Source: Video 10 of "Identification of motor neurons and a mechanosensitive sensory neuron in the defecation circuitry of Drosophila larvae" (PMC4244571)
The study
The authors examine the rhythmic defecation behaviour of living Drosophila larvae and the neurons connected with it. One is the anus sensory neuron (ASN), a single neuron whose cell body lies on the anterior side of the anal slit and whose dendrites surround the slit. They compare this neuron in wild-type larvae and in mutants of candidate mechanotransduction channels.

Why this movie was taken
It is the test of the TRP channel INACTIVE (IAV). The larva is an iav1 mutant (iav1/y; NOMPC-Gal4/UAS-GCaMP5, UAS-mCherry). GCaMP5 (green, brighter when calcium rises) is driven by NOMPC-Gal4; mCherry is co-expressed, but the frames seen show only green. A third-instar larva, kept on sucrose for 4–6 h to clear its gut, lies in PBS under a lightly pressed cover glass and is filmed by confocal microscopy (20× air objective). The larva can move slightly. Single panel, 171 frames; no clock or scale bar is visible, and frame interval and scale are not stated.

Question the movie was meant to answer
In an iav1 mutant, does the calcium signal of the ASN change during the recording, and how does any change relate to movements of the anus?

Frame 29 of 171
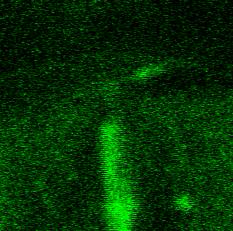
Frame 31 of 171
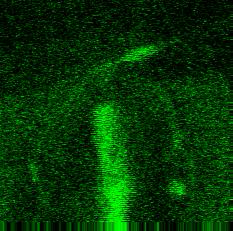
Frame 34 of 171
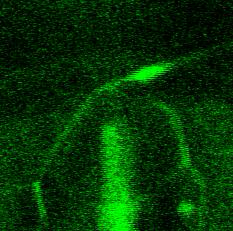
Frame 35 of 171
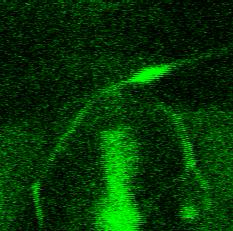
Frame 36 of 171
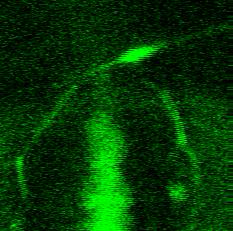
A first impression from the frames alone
The iav1 ASN gives one large calcium response during local anal deformation. Seen: the soma is dim through about frame 29, rises over frames 30-34 to clipping, and stays bright to about frame 40. Both dendritic arms brighten with it. The rounder cell does not, and the arms are faintly visible in the same places when the neuron is dim, so focus alone is a poor explanation. Inference: INACTIVE is not required for this response, although one larva and one episode cannot show whether it is of wild-type size.

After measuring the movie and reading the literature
Anus stretch neuron still fires without INACTIVE channel
In one fly larva lacking the INACTIVE channel, the nerve cell around the anus gives one large calcium-type signal as the anal slit widens, as the source paper already reports with group data.

The anus sensory neuron (ASN) wraps its dendrites round the anal slit. Does it still respond to opening without the TRPV channel INACTIVE? In the one iav1 larva filmed it responds, once. Three things cannot be tested here: mCherry is absent from the file, there is no second iav1 movie, and the peak is clipped.

What is seen. The soma is steady for 26 frames (SD 7%), starts to rise at frames 30-31, reaches dF/F 1.6 at frame 35 with up to a third of its pixels saturated, falls to half by frame 54 and below 10% by frame 73. The first reader caught the rise and plateau but not the long decay. Both arms brighten (left about fivefold, right 2.6-fold), as does the process leading away. The slit widens from about 21 to 31 px.

Against this reading: tissue moves, the right arm dims slightly first, and the rounder cell is not quite flat, dropping 7% and then standing 4% above its start. These are small beside a soma rise of 160%. The soma signal also disappears while the distance to the rounder cell is still about 137 px, against 119 at rest, so position or focus does not track it well.

Other movies. In wild type, 6 of 6 soma peaks come with visible anal movement. The NOMPC rescue shows 5 large events. In the nompC null, 0 of 2 wide openings produces a transient: mean changes of -1.1% and +0.1%, noise SD 3.8%. The three comparison movies, one larva each, thus fit a NOMPC-dependent response. That NOMPC carries the iav1 response, and that stretch causes it, are inferences; the movie shows one coincidence.

The claim is the paper's own. Its abstract says the ASN does not rely on INACTIVE, the text and Video 10 caption repeat it, and Fig 6C gives about 170% for iav1 against about 175% for wild type, not significant. Those group data, not this single larva, carry dispensability. The figures I opened show no iav1 trace or mCherry trace. The nearest other paper opened, PMC2882365, separates NOMPC from IAV in ciliated hearing neurons, where IAV is needed.

What is left is small: in this one event the signal decays before the tissue has returned and starts with slit widening rather than with earlier displacement. This may mean sensitivity to rapid radial opening, but there is one event, no frame interval and no dendrite strain measurement. The finding is real, rightly interpreted and already published in the source, so interest is low.

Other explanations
1. Focus or movement into the plane (about 5%). For: tissue moves; the rounder cell itself varies by about 11% around the event; the right arm dims before it brightens; the control cell is far away. Against: the soma's change is far larger, and its signal is gone by frame 73 while the distance stays about 137 px to frame 80; the image shifts at frames 72-80 give no rise. In the wild type the tomato trace is flat (Fig 5D), but that is another larva.
2. Display, gain or splice artefact (under 2%). Against: background steady, no abrupt jump in the whole-frame mean.
3. Spontaneous or centrally driven firing, with the opening coincidental (about 3%). One event cannot exclude it. Against: 6 of 6 wild-type peaks come with anal movement, and the nompC null is silent at 2 of 2 openings.
4. A response that is partly reduced or slowed in iav1 (about 10%; compatible with the main reading). Saturation and an unstated frame interval prevent a test. Fig 6C finds no significant difference in size, which does not prove equality.

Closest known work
PMC4244571 (source; opened): same neuron, mutant, movie and conclusion, with group data. Nothing in the main claim is new.
PMC2882365 (opened at passages on IAV): in ciliated chordotonal cells antennal sound responses require IAV, NOMPC and IAV sit in separate ciliary zones, and mutants affect antennal oscillation in opposite ways. Same: NOMPC and IAV have separable roles. Differs: there IAV is needed; the ASN is another cell.
PMC11616994 (title and abstract opening only): multidendritic neurons wrapping the cibarium co-express nompC, Tmc and piezo; no iav in the part seen.
PMC3778012 and PMC5895997 (titles and abstract openings only): Inactive or Nanchung-Inactive in auditory neurons.
No other ASN paper appeared in the six searches.

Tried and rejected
Red channel as mCherry: red and blue correlate at 0.96, so it looks like compression spill. First tracks discarded. Left-arm x positions when dim unreliable, so no dendrite strain. Slit width in Video 9: bright slit area and edge width rise at 5 of 5 events, but brightening dendrites may enter those regions, so I do not use this as proof of opening. A check's peak finder gave 4 events in Video 9; its plot and a check show 5. Wild-type amplitude from Video 6 rejected: false-coloured and clipped. Decay: half-decay about 17-19 frames here, 10-20 file frames in Video 9, 7-9 frames (about 6-8 s) in Video 6; without the frame interval of Video 10, neither slowed decay nor a missing second cycle can be judged. The sixth wild-type peak follows the fifth by 21.6 s, shorter than the paper's 38 s mean.

